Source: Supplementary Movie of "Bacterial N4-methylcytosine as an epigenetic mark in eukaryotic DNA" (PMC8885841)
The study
The authors look for modified bases in the DNA of bdelloid rotifers, freshwater invertebrates a fraction of a millimetre long, and ask which enzymes might add them. They use two cultures of the Adineta vaga species complex: a laboratory reference strain and a natural isolate, L1 (AvL1), caught in the wild and kept as a clonal culture in spring water, fed with E. coli.

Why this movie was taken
It introduces the AvL1 isolate as a living animal; it is not an experiment with a treatment. One field of view, no panels. The paper shows a still of AvL1 taken with a polychromatic polarizing microscope, and the movie appears to be of the same kind. No stain or fluorescent marker is mentioned; in this type of microscopy, colours arise from birefringent (optically ordered) material, against a grey background. Frame interval, playback speed and scale are not given, and no clock or scale bar is visible in the frames supplied. The paper does not identify the other objects in the field.

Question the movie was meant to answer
What does a living AvL1 animal look like under polarized light, and what, if anything, does it do over time?

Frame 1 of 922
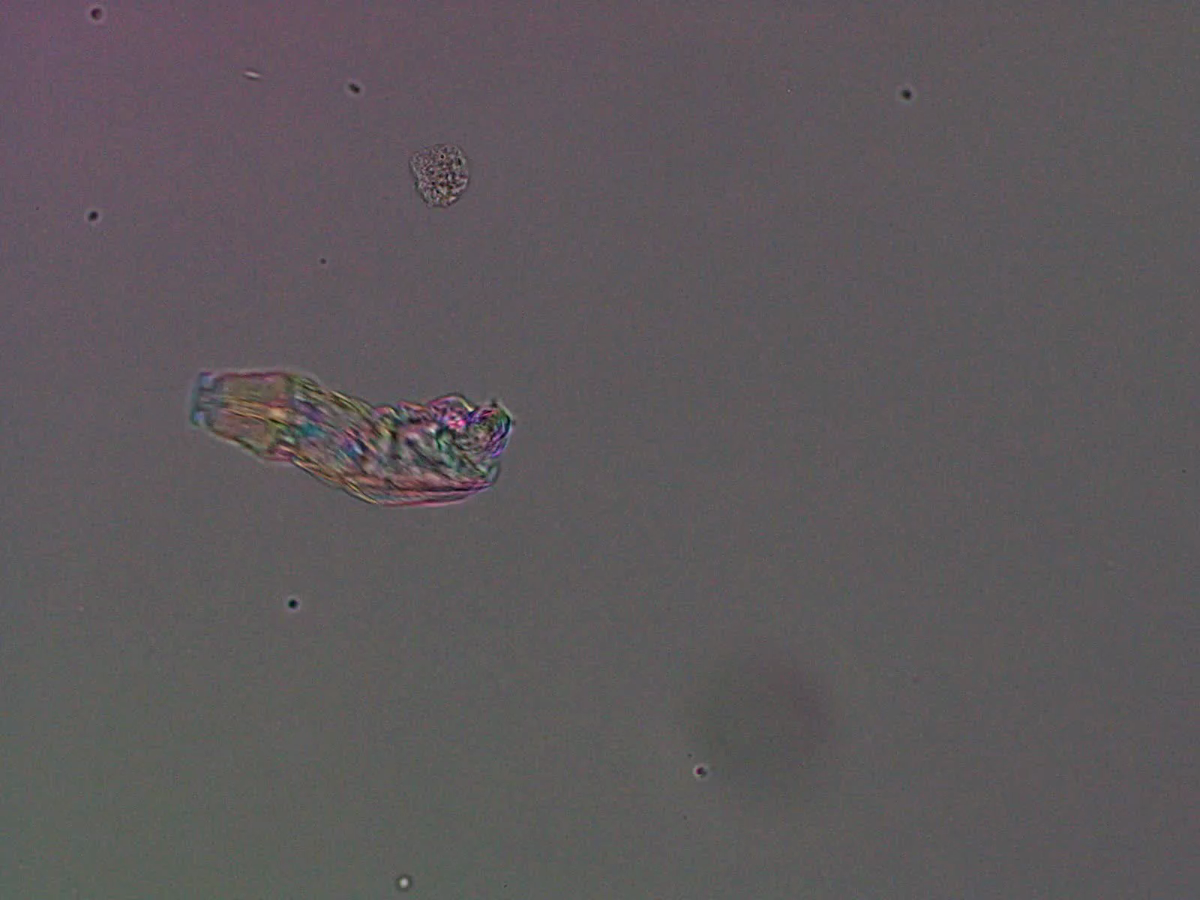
The system is one bdelloid rotifer, *Adineta vaga* L1: an all-female, asexual animal of roughly a thousand nuclei, many in syncytial tissues. Known bdelloid anatomy includes a head with a ciliated feeding field, a jawed pharynx (the mastax), a gut, paired ovaries, and a foot with gripping toes. Instead of an external cuticle, its epidermis is stiffened by a dense protein layer inside the syncytium. *Adineta* typically glides on its head cilia, scraping up bacteria. Longitudinal muscles telescope the body; circular muscles squeezing the fluid-filled cavity extend it again.

Ordered molecules supply the contrast here, so muscle filaments, the epidermal layer and the hard jaws are the likely sources. The lengthwise streaks along the trunk fit longitudinal muscle and folded body wall.

The animal is now bent and partly shortened: one end is blunt and squared off, while the other is crumpled and curled, so its segments are probably telescoped or tucked under. I cannot yet tell head from foot, nor, from one frame, whether it is moving. The granular body nearby lacks the animal's strong birefringence; it could be a bacterial clump, debris or another cell. With no treatment applied, the movie asks what this animal does unprovoked.

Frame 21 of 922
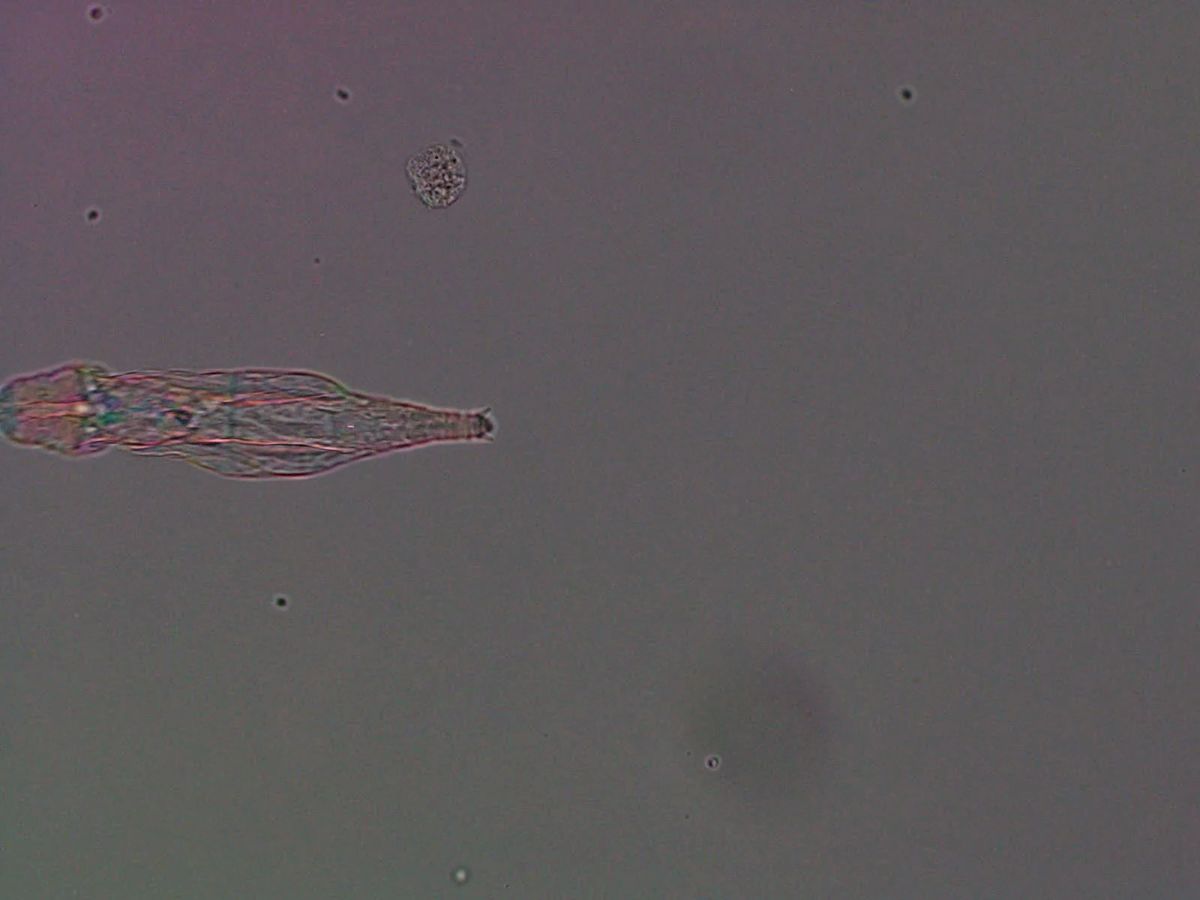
The rotifer is extending from its hind end, the reach phase of a possible creeping step. The front advances by roughly half the animal's starting length while the foot tip scarcely shifts, so the toes are probably attached. That settles the orientation: the blunt leading end is the head, and the crumpled end was the folded rear. The trunk straightens early; then the foot slides out of the trunk, first as a short stump and then as a long taper tipped with small projections, probably spurs or toes.

Longitudinal muscles probably relax while circular muscles squeeze the cavity fluid, turning pressure into length; head cilia may also pull, but none are resolved. As the rear unfolds, its strong, jumbled birefringence gives way to paler, parallel streaks, as expected when stacked layers of ordered wall and muscle spread out and align. So the change probably reflects geometry, not altered molecules. The front is now reaching the field edge.

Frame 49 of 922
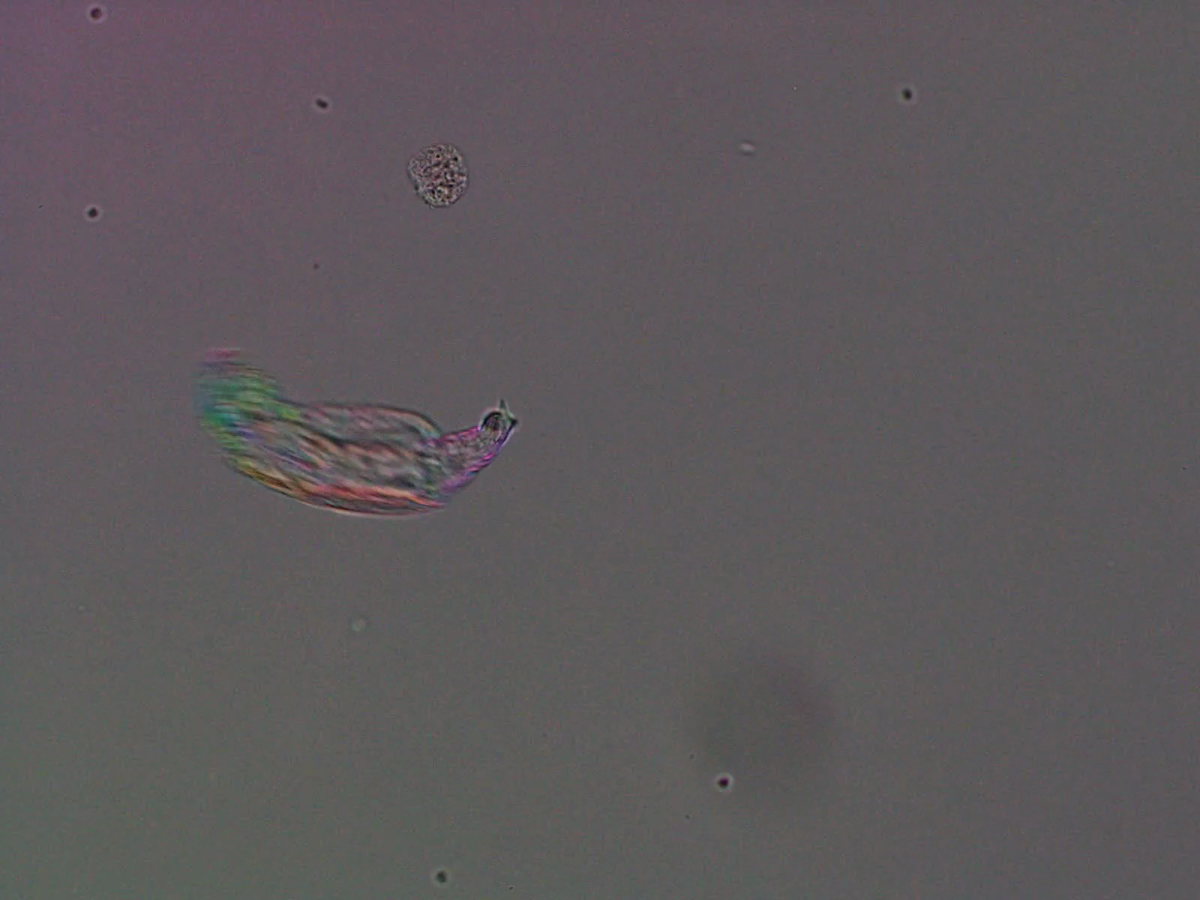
The rotifer reaches further, then abruptly pulls its head back toward the foot. During the slower reach, the foot lengthens while its tip stays put and the trunk slides forward until the head leaves view. Paired projections now stand apart from the extended tip, so they are probably spurs, with the gripping toes beyond them. The head then returns within a few frames, blurred by its speed, and the body shortens sharply and bends. The foot tip shifts only slightly, so the toes probably still hold.

This reversal weakens my reading of a creeping step: in a completed step, the head would hold while the foot was drawn forward. Longitudinal muscles probably fired together, more strongly on one side, folding the foot against the trunk. Bdelloids contract like this when disturbed, but no trigger is visible. Strong birefringence returns at the shortened front, again fitting stacked wall and muscle, although blur smears its pattern.

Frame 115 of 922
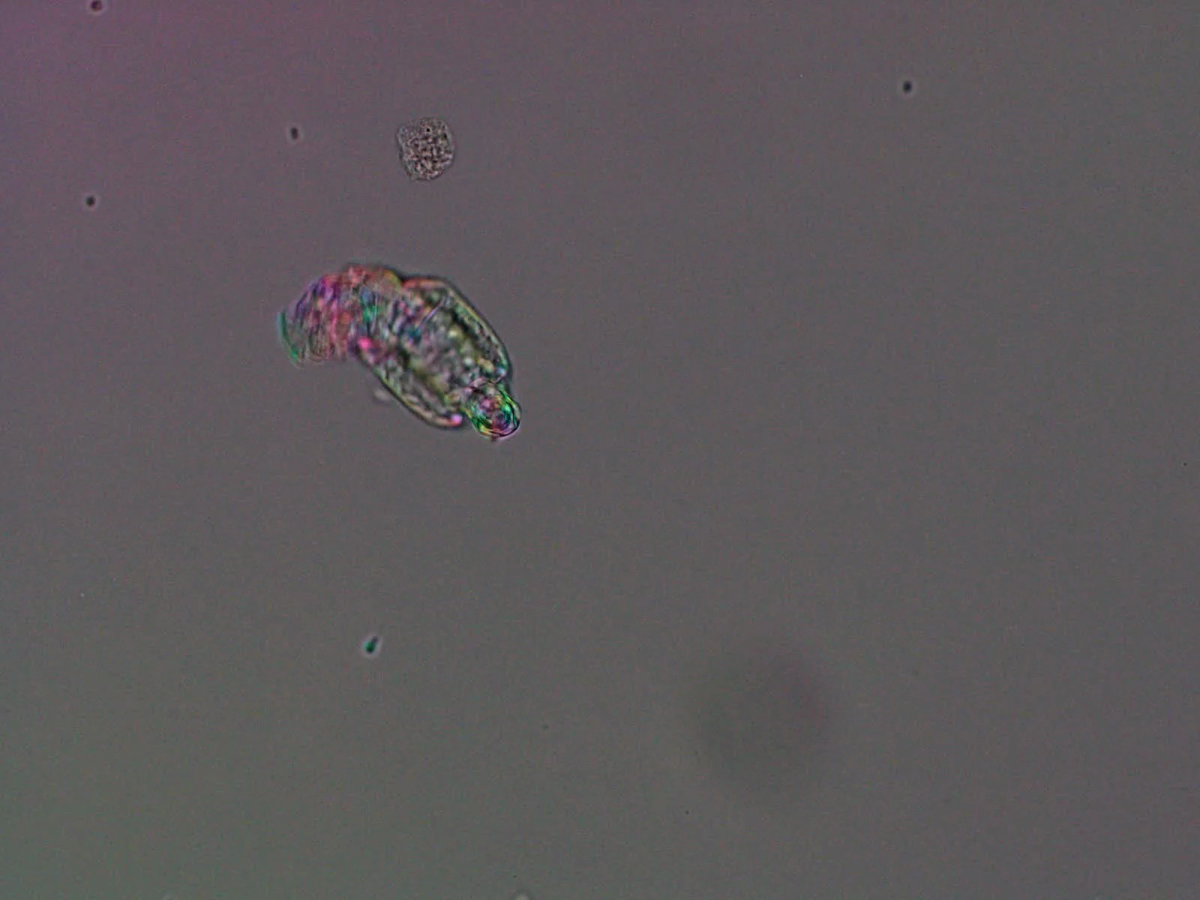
The rotifer repeats its reach and recoil around the same anchor, now in a new direction. The recoil has already left its head pointing to the new side; from that fold it straightens and lengthens, with the body axis about 60 degrees from the first reach, until the head leaves view. It then snaps back by the current frame, with head curled and foot telescoped into the trunk. Extension is gradual, while withdrawal takes only a few frames, as expected if cavity pressure slowly stretches the body and longitudinal muscles shorten it directly.

The foot tip barely moves, so adhesive secreted by the foot glands probably holds the toes. A second unprovoked recoil makes my disturbance reading less likely; tethered searching, or failure to gain a head hold, fits better.

The lengthwise streaks change hue as the body turns, as this optical method predicts for muscle or wall fibres aligned with the body axis. The granular body drifts outward as the head passes it during the reach and part of the way back after recoil, so it is probably unattached and carried by displaced water.

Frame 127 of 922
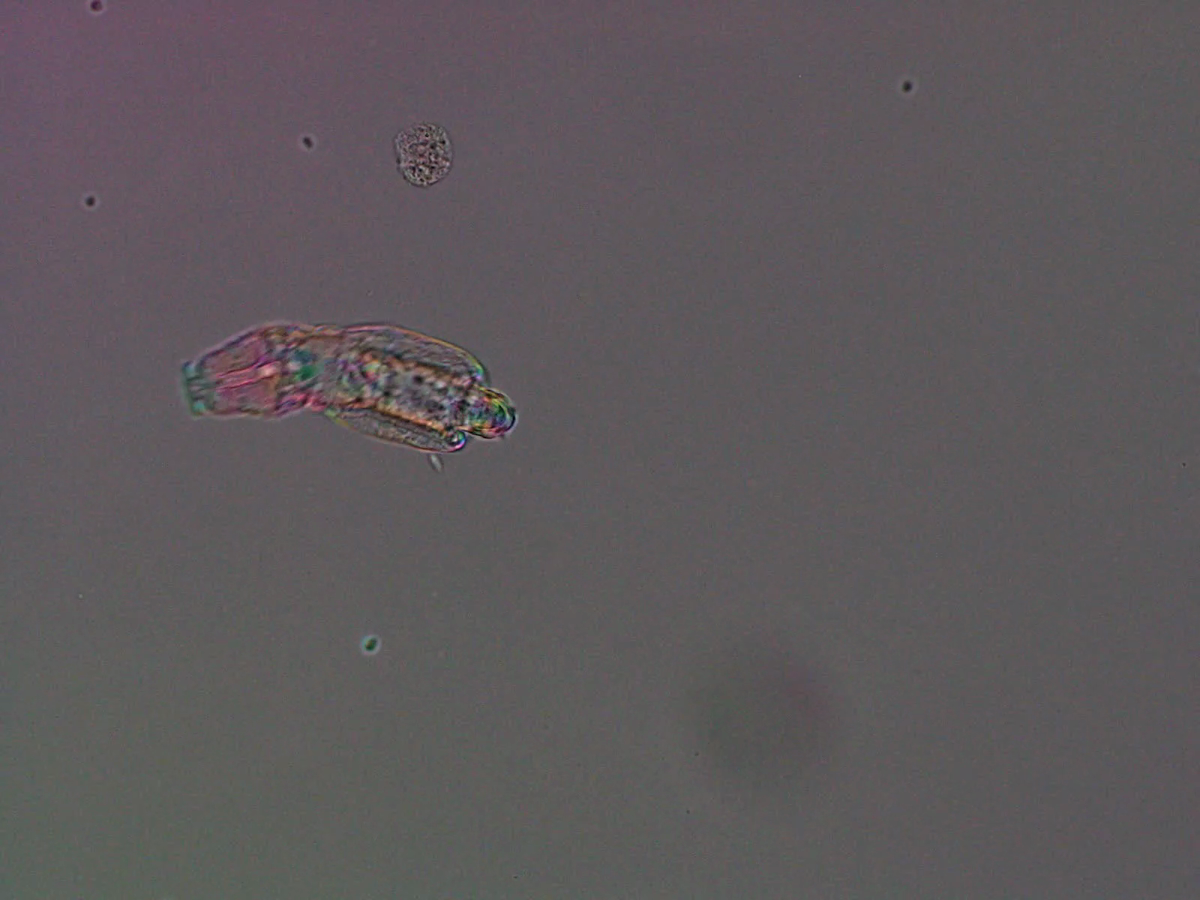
The rotifer begins a third extension from the same anchor, opening front first. The curled head unrolls and lengthens, the bend behind it straightens, and the trunk pivots about the foot until head and toes are about a third farther apart, part of that being straightening. The foot stays telescoped as a strongly birefringent knob and barely shifts. As in the first reach, the foot comes last, so longitudinal muscles in the head and trunk probably relax before those in the foot, letting pressurised cavity fluid unfold the front first. More relaxation on the inside of the bend would straighten and swing the trunk.

Opening the folds also separates the anatomy: lengthwise bands in the head are probably muscle or folded wall, and a distinct patch behind it, which keeps its place as the body unfolds, probably belongs to the mouth or pharynx. The granular core of the trunk is probably gut, although ovaries may overlap it. No jaw or ciliary beating is resolved, so feeding cannot be judged.

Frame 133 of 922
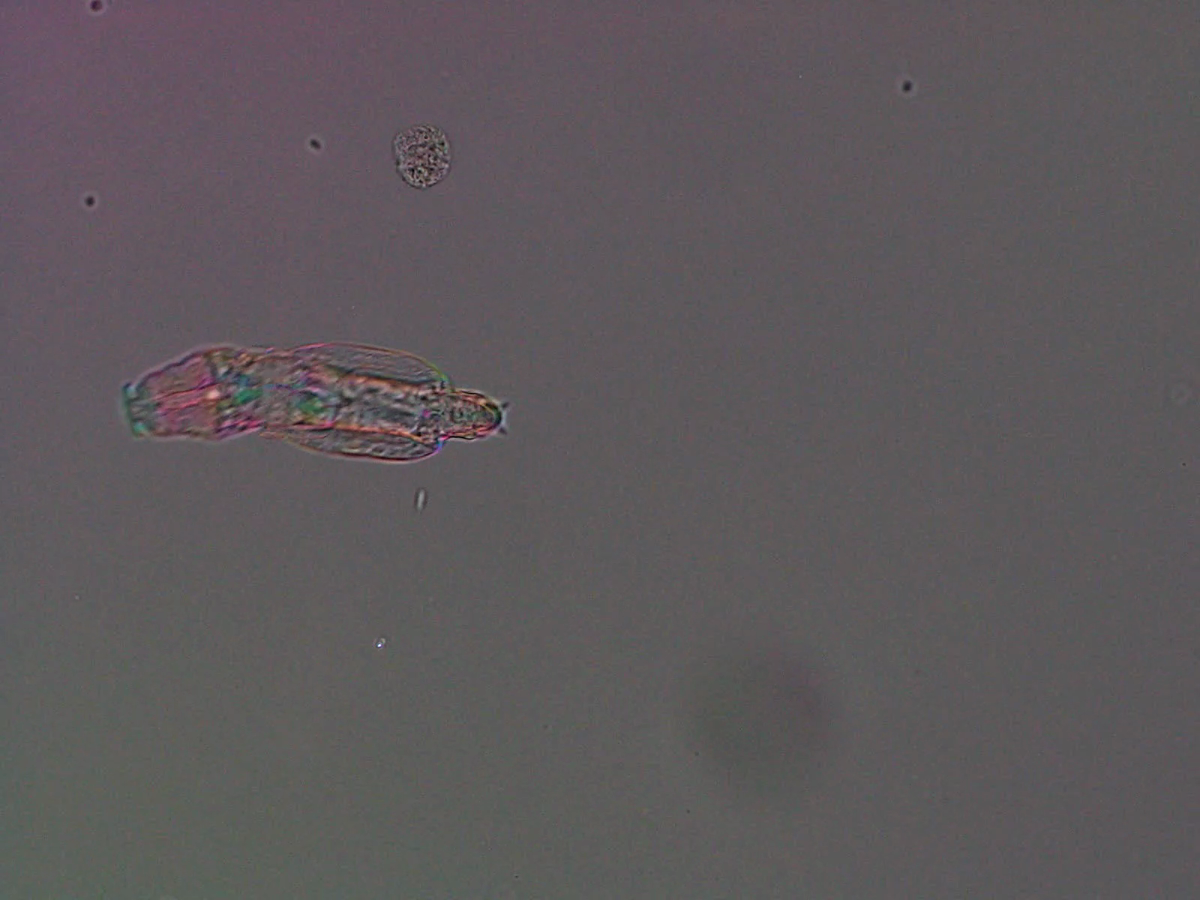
The third reach now spreads from the trunk into the foot. The head advances by roughly a sixth of the body's previous length while the foot tip barely shifts, so the trunk is still pushing off a probable toe hold. The bend behind the head flattens, and the trunk slides forward off the foot, which opens from a tight knob into a short stump with paired spurs at its tip. This supports the front-to-rear order: foot longitudinal muscles are probably the last to relax and yield to cavity pressure. The foot's strong birefringence pales as it unfolds, again fitting less stacking of wall and muscle.

Straightening also separates a second distinct patch at the front of the trunk, behind the one at the base of the head, so there are now two candidates for the mastax. Pale lobes flank the granular core, possibly the paired ovaries beside the gut, or lengthwise folds of body wall.

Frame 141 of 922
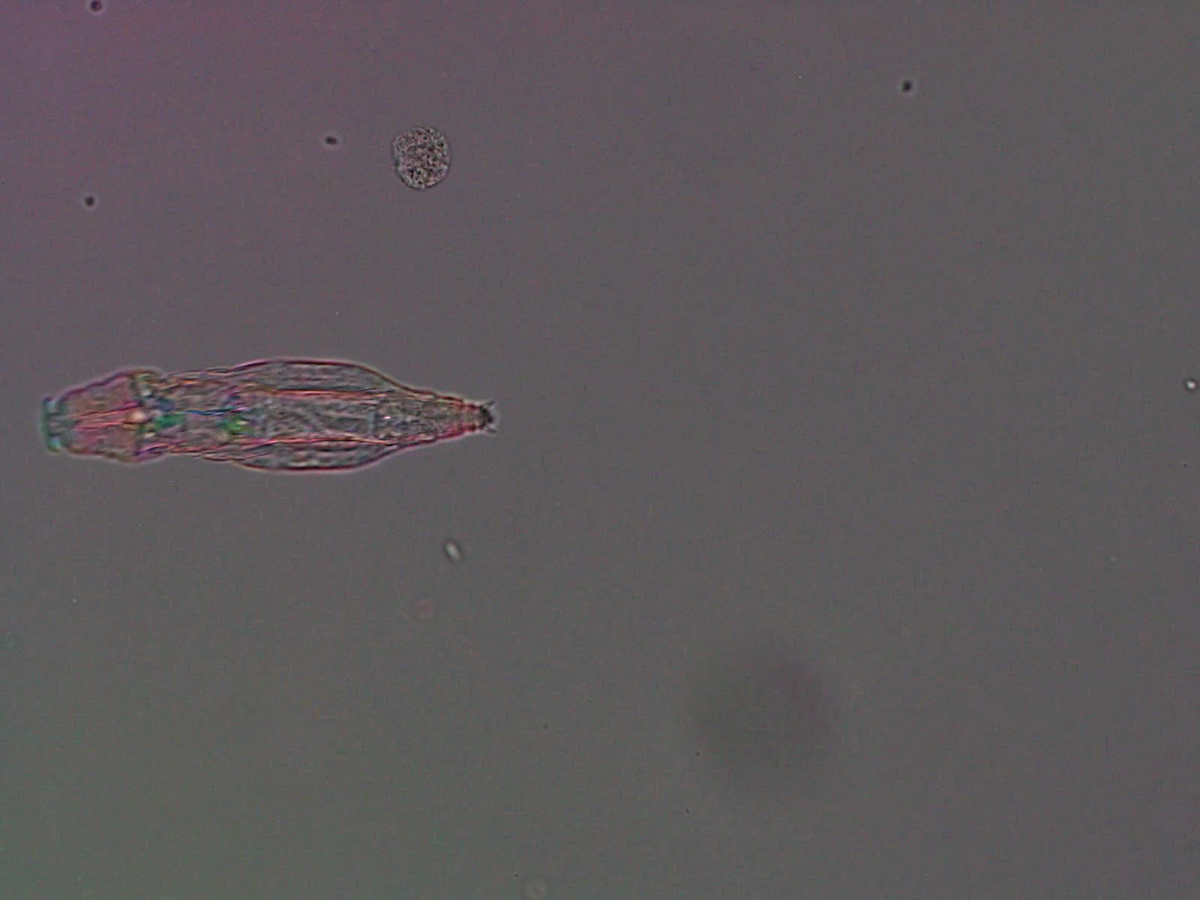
The rotifer almost finishes straightening, and nearly all the new length comes from behind the second patch. The head and the spacing of the two patches change little, while the stretch from the second patch to the foot tip grows by about a third. The front is therefore already almost fully extended, and cavity fluid is probably now unfolding the rear trunk and foot. The trunk keeps its width, so this looks more like telescoped segments sliding out than the whole trunk being squeezed thinner. The overhanging rim of trunk around the foot smooths into a taper as the fold pulls open.

The head advances at a constant speed throughout. Steady pressure could do this, but so could traction by head cilia, which are not resolved. The rear edge of the foot moves forward by only about a tenth of the head's advance, with the spurs carried along and a dark round tip emerging between them. Folded segments being drawn off attached toes would look like this, so it need not mean that the hold is slipping. Nearby particles drift rearward, possibly in displaced water or a ciliary current.

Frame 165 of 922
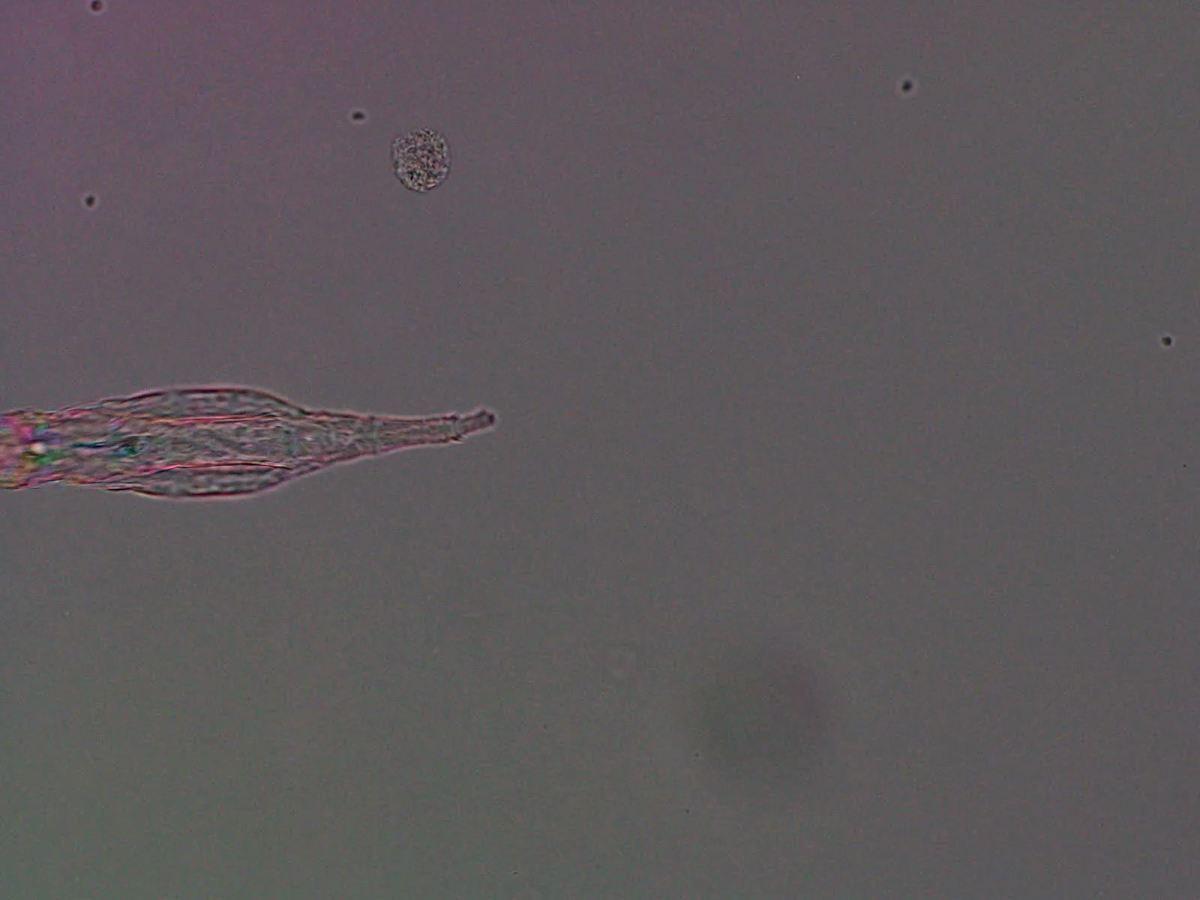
The rotifer completes its third reach by unfolding the foot, then starts to pull back. The stretch from the second patch to the foot tip grows by roughly half while the spacing from the back of the head to that patch barely changes, so nearly all the new length again comes from the rear. The advance slows as the foot straightens, probably because the telescoped segments are nearly fully paid out.

The foot tip holds almost still. The spurs separate from it and are carried forward as a last short segment slides out, ending in two small dark points, so the toes that hold the surface probably lie beyond the spurs.

By the current frame the trunk has abruptly moved back toward the foot, bringing the head–trunk junction into view again. The spurs have moved back too, shortening the last segment, so longitudinal muscles are probably already contracting in the foot. The retreat is much faster than the final reach, suggesting another recoil, though most of the foot remains extended.

